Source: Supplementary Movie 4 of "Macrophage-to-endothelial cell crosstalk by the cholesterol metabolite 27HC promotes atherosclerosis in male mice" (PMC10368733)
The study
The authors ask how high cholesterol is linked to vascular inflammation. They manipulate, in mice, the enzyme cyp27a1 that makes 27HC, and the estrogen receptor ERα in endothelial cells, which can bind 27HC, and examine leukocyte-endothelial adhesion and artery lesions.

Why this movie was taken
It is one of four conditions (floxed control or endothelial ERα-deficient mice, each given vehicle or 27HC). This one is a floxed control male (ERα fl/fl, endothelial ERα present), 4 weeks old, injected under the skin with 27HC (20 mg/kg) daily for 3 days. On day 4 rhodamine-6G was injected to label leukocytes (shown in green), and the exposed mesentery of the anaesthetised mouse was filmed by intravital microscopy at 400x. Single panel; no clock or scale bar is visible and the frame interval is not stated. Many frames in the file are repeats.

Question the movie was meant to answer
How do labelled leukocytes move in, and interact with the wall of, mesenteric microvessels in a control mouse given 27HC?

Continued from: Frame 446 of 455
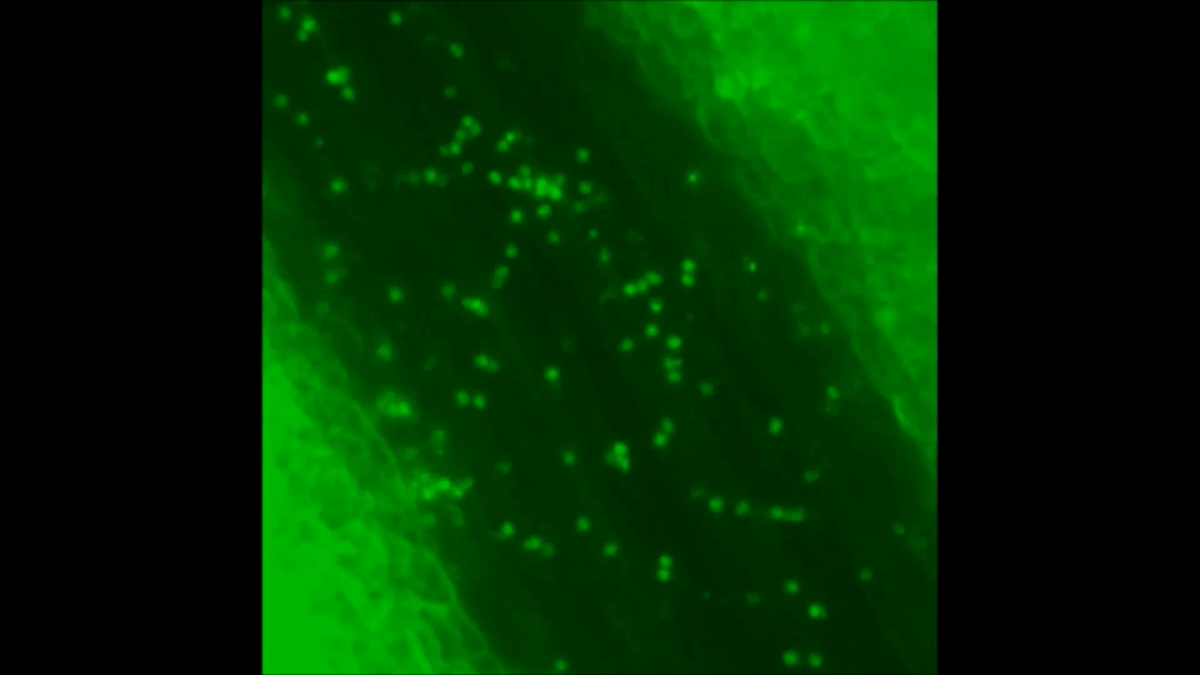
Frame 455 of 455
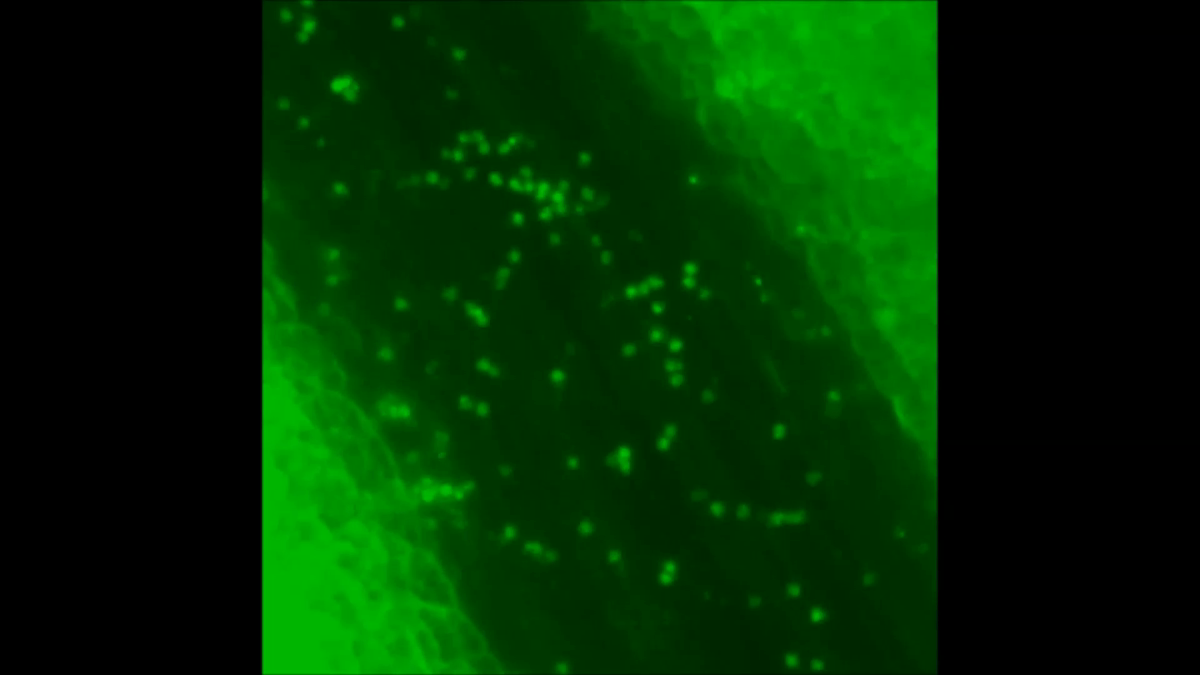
The vessel wall probably captures one more leukocyte beside cells already attached. Next to a close pair in mid-vessel, a faint smear appears on the flow side, then gives way to a distinct round cell just downstream. The pair keeps both members, and the newcomer remains through the last frames, so it probably came from the stream, tethered by endothelial selectins with or without help from the pair. Only a few frames follow, so lasting attachment is unproven.

At the front of the dense cluster, a bright spot resolves into two cells, one slipping to the downstream side. This could be an overlapped member emerging or a new arrival. Farther upstream, a doublet closes on its slower companion.

Most wall leukocytes creep only about a quarter of a diameter in this short span. The movie thus ends with rolling, brief tethers and shifting jams, without clear firm arrest on the vessel face; whether 27HC or ERα alters this needs the comparison movies.

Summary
The lining of this mesenteric vessel, probably a venule, catches leukocytes from the blood, slows them and passes them downstream. About a hundred leukocytes are on the wall throughout, with no net build-up. By frame 29 most are clearly rolling, at a wide range of speeds, while fast streaks show that blood still flows past. Speeds change locally: single cells lurch while neighbours creep (frames 134-161, 398-446), which fits bonds breaking and re-forming cell by cell, probably through selectins. Groups form when fast rollers catch slow ones and open when front cells escape (frames 53-134, 299, 374). A dense upstream cluster packs tighter near frames 239-257, mainly because cells already attached at its rear lurch into it, and it lasts to frame 455, still creeping. Stream-borne cells probably tether near frames 158-188, 191-215, 302-326 and 449-455; other contacts fail or are brief (263-269, 338-365, 407-419). No leukocyte on the vessel face clearly arrests. With no frame interval, real speeds are unknown.

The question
The movie answers the question partly. In this control mouse given 27HC, many leukocytes roll slowly along the wall, jam, regroup and are captured or lost. A mid-vessel pair recognisable at frames 1, 134, 257, 350 and 455 rolls throughout. Capture is probable, since contact itself was never resolved. Firm arrest is undemonstrated: leukocytes that could be followed on the vessel face for about 110 frames moved at least about one diameter, typically three to four. Very slow rollers could still count as adherent under a short time criterion; one mesenteric study required no movement for 20 s (PMC8401286). Cell types and adhesion molecules are unlabelled, and emigration was not seen. The companion movies show far fewer compact leukocytes in a similar field: about nine per frame in the vehicle control, about one in the endothelial ERα-deficient vehicle mouse and about six in the ERα-deficient mouse given 27HC. That direction fits 27HC raising wall interaction through endothelial ERα, but each is one vessel in one mouse, and frame timing may differ, so it cannot prove it.

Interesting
First, attached leukocytes seem to seed capture: newcomers often appear beside residents (frames 203, 302, 452), and some touching cells roll as units (422-446). L-selectin and PSGL-1 support such secondary tethers in flow chambers, and these may matter more in larger venules, although wild-type neutrophils mostly roll singly in small ones (PMC5437312). Sticky endothelium underneath would look similar. I am moderately sure of the pattern. Blocking L-selectin and testing capture positions against chance would separate these.

Second, the dense cluster persists from about frame 257 to 455 yet moves downstream. A fixed patch of adhesive endothelium alone should hold cells in place, so crowding or mutual adhesion probably contributes. I am fairly sure of its movement, less of its cause. Imaging P-selectin and VCAM-1 on the same wall would test this.

Third, a bright speck about 60% as wide as an isolated leukocyte travels along the opposite margin and can be followed as one object from frame 104 to 455. It covers roughly ten leukocyte diameters, nearly stalling around frames 239-301 and speeding up around 323-365, much like a roller. Rhodamine-6G can also label platelets, so it may be a rolling platelet, a small aggregate or a cell fragment. I am fairly sure it is one object, unsure what it is; anti-CD41 labelling would tell.

